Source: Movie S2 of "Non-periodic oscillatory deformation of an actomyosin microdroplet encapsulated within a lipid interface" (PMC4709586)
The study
The authors enclose an actin and myosin II fraction extracted from Amoeba proteus in cell-sized water-in-oil droplets, and study how the contractile proteins organise and act on the soft lipid interface. There are no living cells in the droplets. The fraction holds about 3 mg/ml actin, 6 mg/ml myosin and 1.8 mM ATP, plus up to 15% other proteins. The interface is a monolayer of the positively charged lipid DOTAP, meant to attract the actomyosin electrostatically; outside is mineral oil.

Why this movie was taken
Transmitted-light movies show the droplet outline but not the actin, so the actin distribution was filmed. Single panel, greyscale, spinning-disk confocal fluorescence of one droplet at room temperature. Brightness reports actin filaments, stained with Acti-stain 488 phalloidin according to the methods; myosin and lipid are not described as labelled here. Played at real time; no clock is printed, and the frame interval and time since droplet preparation are not stated. Scale bar 50 µm.

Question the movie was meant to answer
How is actin distributed inside the droplet over time, and how does this relate to the shape and position of the interface?

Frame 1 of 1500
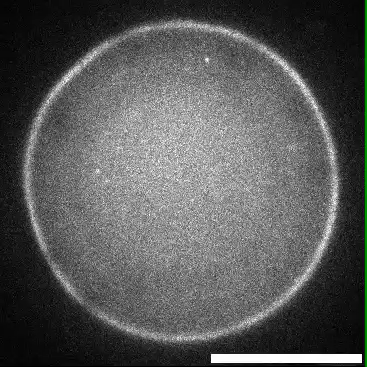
Actin filaments here form two pools: a thin cortical shell against the lipid interface and a diffuse pool throughout the interior. The droplet, about 107 µm across, is a cell-free stand-in for an amoeba's cortex. Actin and myosin II from *Amoeba proteus* sit inside a DOTAP monolayer whose positive charge should attract the negatively charged filaments. In living cells, myosin II filaments hydrolyse ATP to slide actin filaments, so a cross-linked cortex comes under tension, can flow or tear, and deforms the surface it is attached to. The test is whether this fraction does the same with only a soft lipid-oil interface to pull on.

At present the cortex is a continuous rim about 3 µm wide, somewhat uneven in brightness, with no gap or detached layer. This fits recruitment by DOTAP, though one frame cannot show how the shell assembled. The interior holds a few bright specks and faint short streaks, probably small actin aggregates and bundles, but no resolved network or contracted mass. Its signal falls off toward the rim, which could mean actin depleted beneath the cortex or simply uneven illumination. The outline is nearly round, so any cortical tension is close to balanced by interfacial tension and internal pressure; contraction itself cannot be judged yet.

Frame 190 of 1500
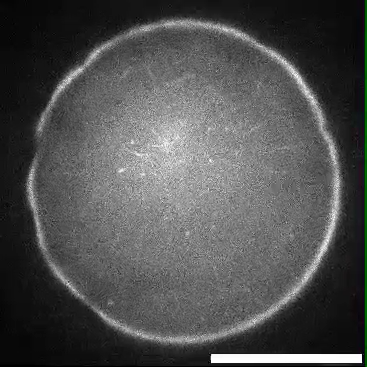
The actomyosin has begun to generate uneven stress: the interface buckles inward while interior actin gathers into bundles. The lower-left rim dents slightly first. Notches then form on the left and right flanks, and the left one deepens to about 4 µm until the outline is scalloped, with bulges between the dents. The cross-section keeps its area, which argues for local deformation rather than shrinkage of the whole droplet.

Faint short strands are already present before the first dents, so some bundling precedes any visible pull on the interface. They become more numerous, and late on they converge loosely on a brighter focus, off-centre toward the most deformed side. Myosin is probably sliding and gathering filaments from the diffuse pool, though bundles drifting into the focal plane could contribute.

Uniform cortical tension would keep the droplet round, so the dents need either inward pull by actin linked to the cortex or buckling of an unevenly contracting shell. No strand visibly bridges focus and rim. Cortical actin nearly disappears at the left notch, suggesting thinning or tearing, unless the interface tilts out of focus there.

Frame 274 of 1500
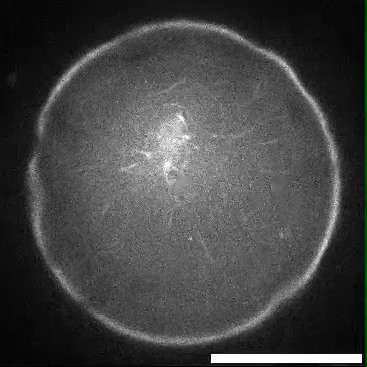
The interior actin is condensing into a contractile cluster. The loose focus has grown into a brighter, irregular aggregate with several dense knots. Longer thin bundles now lie around it, many pointing roughly toward it, as expected if myosin draws filaments inward and aligns them under tension. The aggregate remains off-centre, and no bundle visibly reaches the rim.

Meanwhile, the interface deforms repeatedly rather than folding once. The upper-left notch smooths out, returns at nearly the same place, then disappears as another dent forms closer to the top. Dents later develop on the upper-right and lower-right flanks. Local contraction probably pulls or buckles the interface until the cortex slips or yields, and interfacial tension then rounds it again.

The actin-poor gap on the left persists while neighbouring dents come and go, which favours a lasting weak spot in the cortex, though a tilted interface remains possible. Just below it, the rim has become broad and diffuse, perhaps a fold or loosened cortical actin.

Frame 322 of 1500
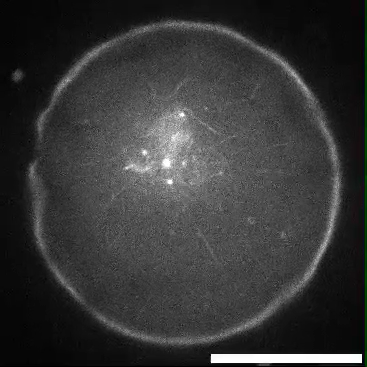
Contraction in the interior now works on a local scale: the irregular cluster resolves into several compact, very bright actin foci set in a hazy mesh. A short strand on its left side shrinks to a dot, and the lower knot rounds up and brightens. Myosin is probably sliding and packing nearby filaments into aster-like clumps, which haven't merged into one mass. Bundles still form: a curved strand thickens beside the foci, and a new thin one points toward the upper focus. The cluster as a whole barely moves, so no net pull toward any side is evident.

At the interface, the right-flank dents relax, while a shallow kink appears late just above the left gap. That gap widens slightly between well-defined cortical ends, strengthening the case for a real break. Interior actin stays confined there, so the lipid interface is probably intact. In cells, pressure often drives a bleb through such a hole; here the interface remains slightly indented, suggesting too little outward pressure or continued inward pull.

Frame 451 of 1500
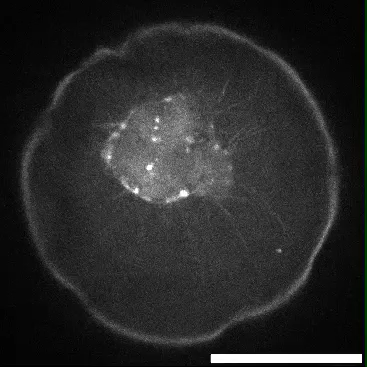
The scattered actin clumps are now part of one rounded, actin-rich body, which expands from about 33 to 41 µm across. Its haze gains nearly half again relative to both the diffuse interior and the cortex, so it probably gathers actin, although a thicker part of the body entering the focal plane could contribute. The source isn't shown: interior and cortex dim together in constant proportion, so the diffuse pool isn't selectively depleted, and their shared dimming is probably bleaching or an image rescaled to its brightest foci. The hazy core holds several foci, and late on a sharp border studded with foci forms along its left and lower sides. That border is probably where myosin compacts incoming filaments. Thin bundles fan out from the body, especially on its right, as expected for filaments being reeled in. Some end a few micrometres short of the cortex, but none visibly reaches it.

The interface becomes more scalloped as the body grows: a notch forms and sharpens at the upper left, and dents deepen at the lower right and lower left. The left gap closed early, and a faint stretch reappeared slightly higher, beside a new indentation. The earlier reading of a lasting break was therefore too strong; transient thinning and resealing, or interface tilt, fits better.

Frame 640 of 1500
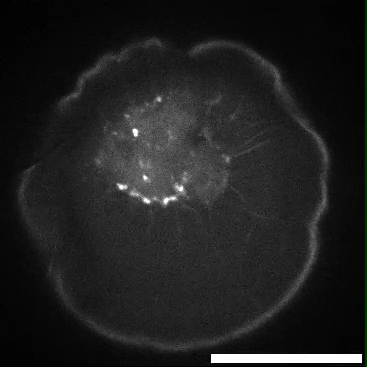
Actomyosin contraction now packs actin within the body rather than enlarging it. The body stays about 40 µm across and drifts less than 2 µm, while a bent strand in its core shortens into one bright focus. Its continuous lower border breaks up into beads, as expected if myosin draws filaments into clumps, and its left border fades. Thin bundles persist, mainly on the right. Body, interior and cortex all dim together, through bleaching or image scaling; the body's haze doesn't gain on the interior, so further actin uptake isn't detectable.

The interface deforms most where the body lies closest. The top notches first and sinks about 9 µm, then the upper-left cortex crumples, and the upper-right and right flanks scallop inward by 4–5 µm. The lower-left dent meanwhile fills and bulges about 5 µm outward, and the bottom stays smooth. The cross-section loses roughly 5% of its area, so fluid is probably displaced away from the body and partly out of the plane. The short wrinkles suggest a contracting or compressed cortex buckling locally; pull from the body is possible, but no bundle visibly bridges them. The left rim fragments, partly reappears, and ends with a gap of roughly 20 µm, with a smaller one at the top. Tearing or out-of-plane folding could explain both; no actin visibly escapes.

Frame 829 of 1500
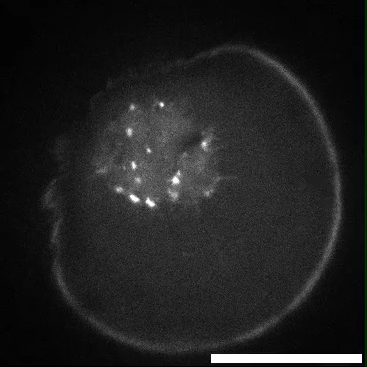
The actomyosin system is becoming one-sided: the interface crumples and moves inward beside the actin body, while the opposite flank rounds into a smooth bulge. The lower-right dents relax first, as an upper-right notch sharpens. Bundles from the body point toward that notch, the longest ending 7–9 µm short of it. A bright focus then grows at the inner end of this bundle, the bundle shortens into it, and over the same frames the notch smooths out quickly. A tether letting go and being reeled in by myosin would fit, as would cortical slip followed by rounding under interfacial tension; no actin is seen across the remaining gap.

The body drifts only about 2 µm toward the left, though its right edge retracts slightly and its beaded border condenses into fewer, separate foci. The left and upper-left rim folds inward by about 8–12 µm as the right moves outward by about 5 µm. The cross-section loses another 4–5% of its area, so fluid is probably displaced to the right and partly out of the plane rather than lost from the droplet.

The top gap closed early, so it was not a lasting tear. The upper-left cortex then faded sharply, through actin loss or interface tilt.

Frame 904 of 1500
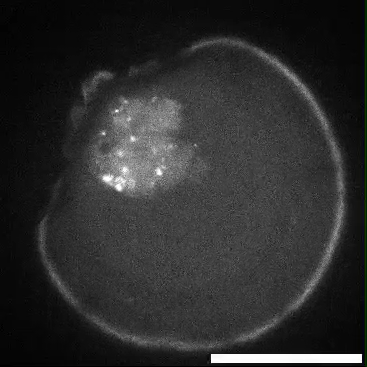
The actin body now moves as one unit toward the crumpled upper-left flank. After a quiet start, its scattered foci travel together by roughly 6 µm, while the right rim moves slightly outward, so this isn't drift of the whole droplet. Such parallel motion suggests a mechanically connected gel. The body's cross-section also shrinks by about a third: its right edge retracts further, the focus there vanishes, and the lower-left beads merge into one bright cluster. Compaction is one reading, but its haze doesn't brighten relative to the interior and its foci lose contrast, so the body may partly have moved through the focal plane.

Just before and during this shift, short bundles on the right disappear and a faint long strand toward the lower right comes and goes. Loss of pull on that side would leave myosin-driven tension toward the nearby cortex unopposed. No link to that cortex is visible, but in *Xenopus* extract droplets actomyosin bridges that pull a cluster to the edge were also hard to image, and cutting them sent it back toward the centre [PMC7295813]. Flow driven by the changing interface could also carry the body.

The folds on the lower-left rim smooth into a bulge, leaving the interface beside the body flattened. A crumpled cortical arc appears at the upper left, so the earlier fading there was probably partly folding or tilt. The interior brightens together with the body's haze and the intact cortex by a similar factor, about one and a half, so this is an overall imaging change as the foci lose prominence, not actin release.

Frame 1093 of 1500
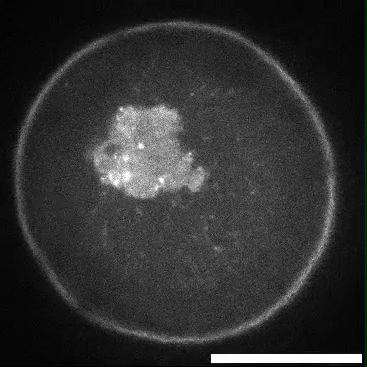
The cortex beside the actin body has released or yielded, and interfacial tension has pulled the droplet round again. The recoil spreads along the interface: the top springs out first, by about 12 µm, then the flattened upper-left and left flank follows, reaching roughly 14 µm in the first third of the interval as its last crumpled bump smooths away. The cortex there is now continuous, so its earlier fading was mostly folding or tilt, unless actin rebound quickly. Later the left flank eases out another 4–5 µm while the opposite rim retreats 2–3 µm. The cross-section ends slightly larger than before the contractions, so the droplet may also have shifted or changed height relative to the focal plane.

The body doesn't follow the flank. It edges less than a micrometre toward it, then moves back 1–2 µm, so any link between them has let go or was very compliant. Its foci keep their arrangement, as expected for a cohesive gel. Its outline then sharpens into lobes as it gains brightness relative to the interior. Its section doesn't shrink meanwhile, so actin uptake or a change of focus fits better than further compaction.

The interior shows almost no bundles while the droplet is round. Later, specks and short strands reappear around the body as a shallow upper-right dent comes and goes, hinting that a new contraction cycle is assembling.

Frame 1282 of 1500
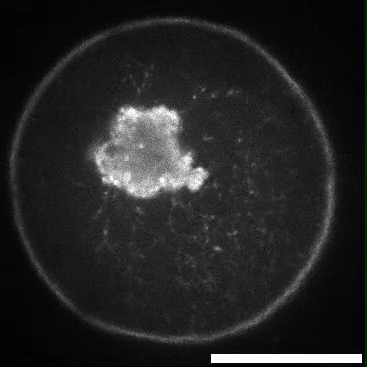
The system has largely stopped moving, but actin is still redistributing. After the left and top flanks ease outward by 1–2 µm early on, the droplet stays nearly round and its cortex continuous. The body and the surrounding specks and short strands hold their positions, with none visibly reeled in. They therefore don't support the new contraction cycle I suggested earlier.

The body's lobed edge becomes a bright shell around a dimmer core, going from slightly dimmer than the core to about a fifth brighter. It gains about 45% on the cortex, and more on the diffuse interior. The specks gain too. Because the image appears scaled to its brightest structure, only these ratios count, but an exposure change cannot alter them. Small filaments from the diffuse pool probably diffuse to the body and bind at its surface first, with the scattered specks capturing some too. Uneven bleaching, or lobes settling into focus, may contribute.

Motor activity has perhaps declined: if ATP is running out, myosin would grip actin in rigor, still capturing filaments without sliding them. A pause with too little connected network to transmit force would look similar.

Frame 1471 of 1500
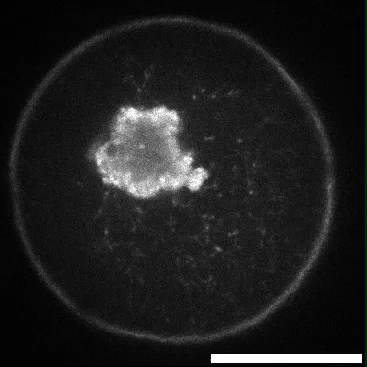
The actomyosin has come to a mechanical standstill. The interface stays round, the actin body keeps every lobe in place, and even isolated specks and short strands shift by about 0.1 µm at most. Small aggregates loose in fluid should jitter and wander, so a sparse mesh too faint to resolve probably holds them, although a very viscous interior could do the same. If that mesh exists, it isn't visibly contracting, which weakens the idea that motion stopped only for want of a connected network. Myosin locked in rigor by low ATP fits better, but a pause between contractions can't be excluded.

Actin redistribution continues but slows. Measured against the shell, the diffuse interior loses about a fifth, the cortex somewhat less and the core about a tenth, much smaller changes than before. The surrounding specks still gain on the diffuse interior, though they slip slightly against the shell. That is compatible with both shell and specks capturing a dwindling diffuse pool; bleaching of the label could produce part of it. The cortex remains continuous and round, so its dimming needn't mean detachment from the lipid.

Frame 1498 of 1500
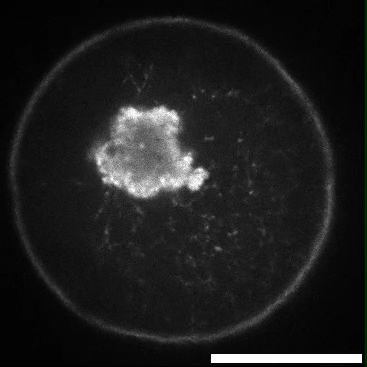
The actomyosin stays at rest to the end: the interface remains round, the cortex is continuous, and the body keeps its lobes and its off-centre position. Its shell and core show no brightness trend beyond flicker, so actin uptake isn't detectable over these few frames.

The specks also hold their places. Some line up in faint, forked strands above and below the body, slightly easier to see now, probably because the image is less noisy. This modestly favours the sparse mesh I proposed, though continuous links to the cortex still can't be seen.

Low ATP and rigor myosin remain one guess for the arrest. Another is that contraction has used up the connected network: phalloidin stabilises filaments, so actin packed into the body may not be recycled into new bundles. In *Xenopus* extract droplets, phalloidin let networks shrink but contractile waves did not persist [PMC7295813]; the labelling dose here may act more weakly. Either way, the droplet ends with actin split between a compact body, a cortex and a remaining diffuse pool with fixed specks, and a round interface that shows no sign of uneven pulling.

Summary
In this cell-free droplet, actin filaments divide between a cortex at the DOTAP interface and a diffuse interior pool (frame 1). Unlabelled myosin probably supplies the force. By frame 190 the interface dents and interior filaments, some already bundled, converge. They form an off-centre cluster that resolves into compact foci (frame 322), then a hazy body about 40 µm across with bundles around it (frame 451). Through frames 640–829 the interface notches and rounds repeatedly, then crumples inward by about 10 µm beside the body while the opposite flank bulges; the cross-section loses almost a tenth of its area. By frame 904 the body has shifted about 6 µm toward the crumpled flank, its foci moving together. The top and then the left flank spring out about 14 µm and the droplet rounds (by frame 1093), probably because the cortex yielded and interfacial tension took over. Afterward, motion nearly stops, yet the body's edge becomes a bright shell relative to its core, the cortex and the interior (frames 1093–1498). Frame spacing is unstated, so rates are unknown. The images appear rescaled to their brightest structure, so only brightness ratios are meaningful.

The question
The movie answers the question partly. Actin's distribution is clear: cortex plus diffuse pool (frame 1), foci and bundles (322), a large off-centre body (829), then a bright-edged body with a persisting cortex, fixed specks and a remaining diffuse pool (1498). Its relation to the interface is correlative. Deformation is strongest beside the body, where cortical actin looks faint or folded while the far cortex stays smooth (829). Yet the body remains off-centre when the droplet is round (1093, 1498), so its presence alone doesn't deform the interface; ongoing contraction or a connection is probably needed. One plane shows no link from body to cortex, and tilt can mimic cortical loss.

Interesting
1. The flank springs out while the body shifts only 1–2 µm (frames 904–1093). A link may have failed, or the cortex may have buckled by itself. Abrupt release is well supported; its cause isn't. Laser-cutting the gap between body and cortex, with 3D imaging and labelled lipid, would help: a link under tension should recoil, as cut actomyosin bridges did in *Xenopus* extract droplets, where such bridges were also hard to see by confocal imaging [PMC7295813].

2. The stationary body gains at its edge relative to everything else (frames 1093–1471). Filaments may still bind there without large-scale contraction. I'm moderately confident of redistribution, since shell-to-core and shell-to-cortex ratios rise and can't come from image scaling, but uneven bleaching or a focus change could contribute. Photobleaching part of the shell, or adding actin of a second colour, would test for uptake.

3. Specks and forked strands hardly move late on (frames 1282–1498), suggesting an arrested sparse mesh. The companion transmitted-light droplet keeps rippling throughout its movie, so a full stop is not a routine pause there. ATP depletion with myosin in rigor is one guess; loss of filament turnover is another, since phalloidin stops contractile waves from persisting in *Xenopus* extract droplets [PMC7295813]. Releasing caged ATP should restart contraction in the first case only, and tracer beads would separate a mesh from viscous fluid.

